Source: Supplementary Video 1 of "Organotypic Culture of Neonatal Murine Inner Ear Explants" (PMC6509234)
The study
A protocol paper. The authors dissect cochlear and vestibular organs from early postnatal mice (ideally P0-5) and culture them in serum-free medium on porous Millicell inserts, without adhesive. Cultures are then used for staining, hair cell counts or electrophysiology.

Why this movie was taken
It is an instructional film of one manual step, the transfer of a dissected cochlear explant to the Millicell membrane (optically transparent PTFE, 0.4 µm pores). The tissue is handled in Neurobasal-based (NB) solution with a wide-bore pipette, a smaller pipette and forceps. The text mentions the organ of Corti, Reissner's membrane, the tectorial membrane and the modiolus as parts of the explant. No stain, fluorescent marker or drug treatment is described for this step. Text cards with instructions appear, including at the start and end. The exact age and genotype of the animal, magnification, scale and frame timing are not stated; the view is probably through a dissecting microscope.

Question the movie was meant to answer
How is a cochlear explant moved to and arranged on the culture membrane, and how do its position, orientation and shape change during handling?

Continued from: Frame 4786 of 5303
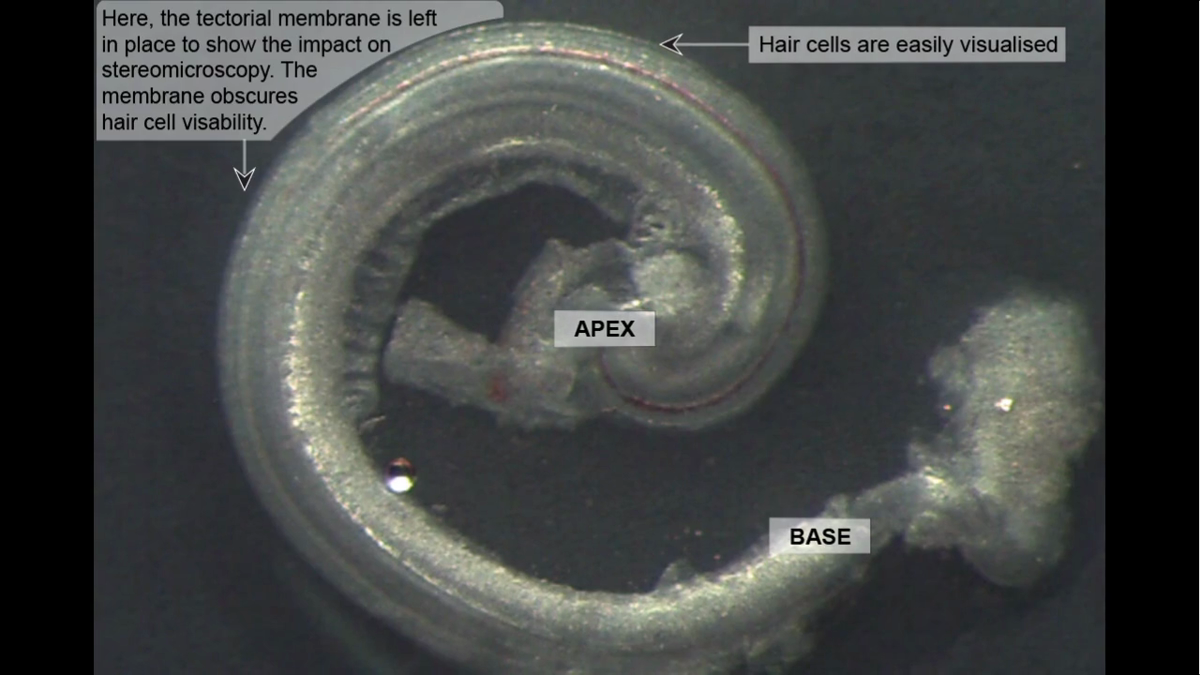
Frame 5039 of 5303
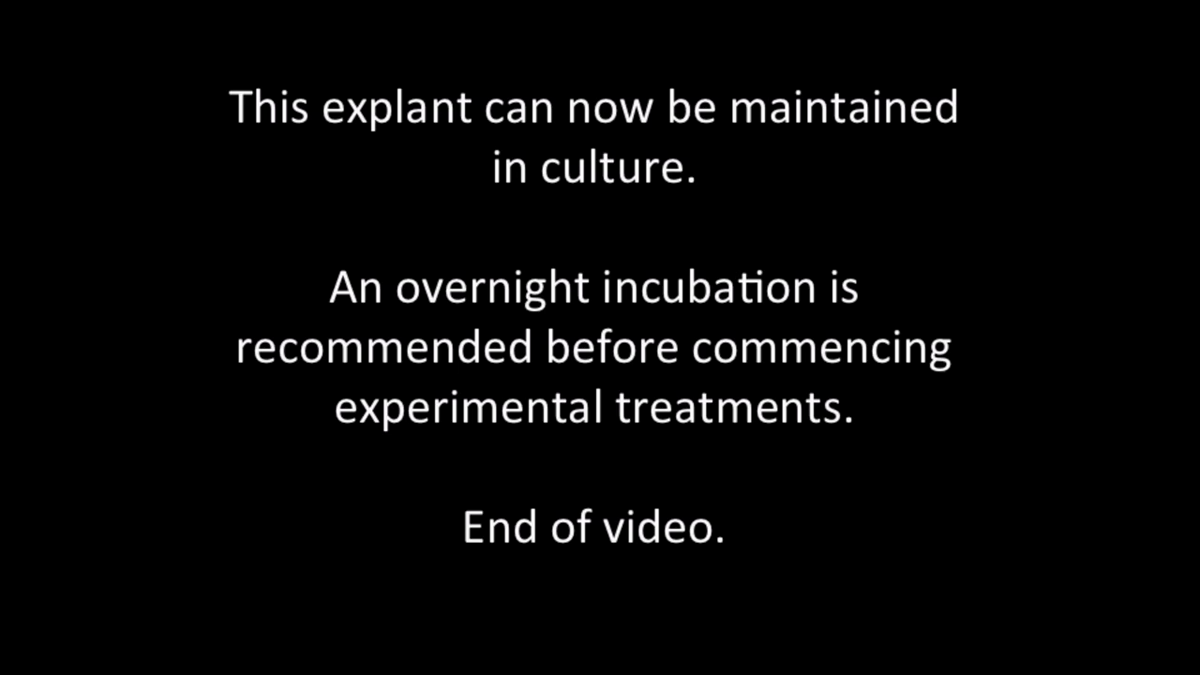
The explant shows no change in coil, basal flap or apical strip before the closing card replaces it, but this labelled view is a held image, so its stillness adds nothing to the case for attachment.

The card says the explant can now be cultured but recommends overnight incubation before treatment. That fits my view that fluid forces hold the tissue at first and cell-made adhesion comes later. The wait probably also lets cut edges seal, injured cells die or recover, and metabolism settle, so that dissection damage is not mistaken for a treatment effect. In other mouse cochlear cultures, hair cells whose tip links, the filaments that gate mechanotransduction channels, had been broken regained transduction-dependent drug uptake within 24 hours (PMC3554584).

The movie therefore shows that the elastic coil can be moved, opened and laid flat without visibly breaking its sensory ribbon. Adhesion, hair cell survival and function remain for later tests.

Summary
The neonatal cochlear explant is an elastic spiral of sensory epithelium and supporting matrix, and its hair cells must face up on the culture membrane. Frame timing is unknown, so times are frame numbers. Four explants float with their coils intact by frame 254, and one is collected by 386, coil first. A coil lies in a medium pool on the membrane by 804 and is still unanchored at 1706. Forceps uncoil what is probably the same explant in steps by 2344; it springs partly back after each spreading, and again by 2487, probably because matrix stores strain. By 3235 it spreads by about 15% across and 5% along, most likely as the fluid film thins and surface tension presses it down. By 4280 forceps have widened the loop and moved the basal flap outward; about a third of the outer turn's displacement springs back and the rest stays. Labels at 4786 mark the apex, base, hair cell region and remaining tectorial membrane. The sensory ribbon shows no visible break, but cell-made adhesion, hair cell survival and function remain untested.

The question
The movie answers this clearly for the gross steps and partly overall. The explant is collected in medium through a pipette (254–386), released into a pool on the membrane (694–804), turned by flow and briefly tipped on edge without being left flipped (1706), uncoiled with forceps (1909–2487), flattened, probably by fluid removal (2773–3235), handled out of view during a card (3345–3642), and rearranged (3642–4280). Its shape goes from a tight, mobile coil to an open, flat spiral that holds its form (4357). A curled thread on its outer margin supports one explant from the pool to the flattening. Several points stay open: most spreading precedes any pipette in view, no membrane is identified while being folded, and the upward face is supported by labels (4786), not by resolved hair cells.

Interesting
1. The coil springs back from each forceps spreading in deeper medium, though some opening remains (1909–2487); after flattening, only about a third of the outer turn's displacement returns (3745–3880). Capillary contact may hold the rest, but the tissue also took new resting shapes in deep medium, so yielding or friction could explain both. My confidence in capillarity is low to moderate. Refloating explants at set times would test this: early recoil implies capillarity, and its later loss implies cell-made adhesion, which staining for focal adhesion proteins could check.

2. A red line follows the labelled hair cell band (3642, 4786), a little inside the outer edge. Trapped red cells in the spiral vessel beneath the basilar membrane would explain it. I am fairly confident it is a vessel, less so which one. Endothelial and hair cell staining (CD31, myosin 7a) in optical sections would place it.

3. A strand with regular rungs lifts off the modiolar edge between two views (2487–2773), persists (3235, 3642) and later becomes a wrinkled sheet (4280). This could be displaced tectorial or Reissner's membrane, or cut radial nerve bundles. My confidence is low. Alpha-tectorin and neuronal tubulin staining, with nuclear counts because the tectorial membrane is acellular, would separate them.

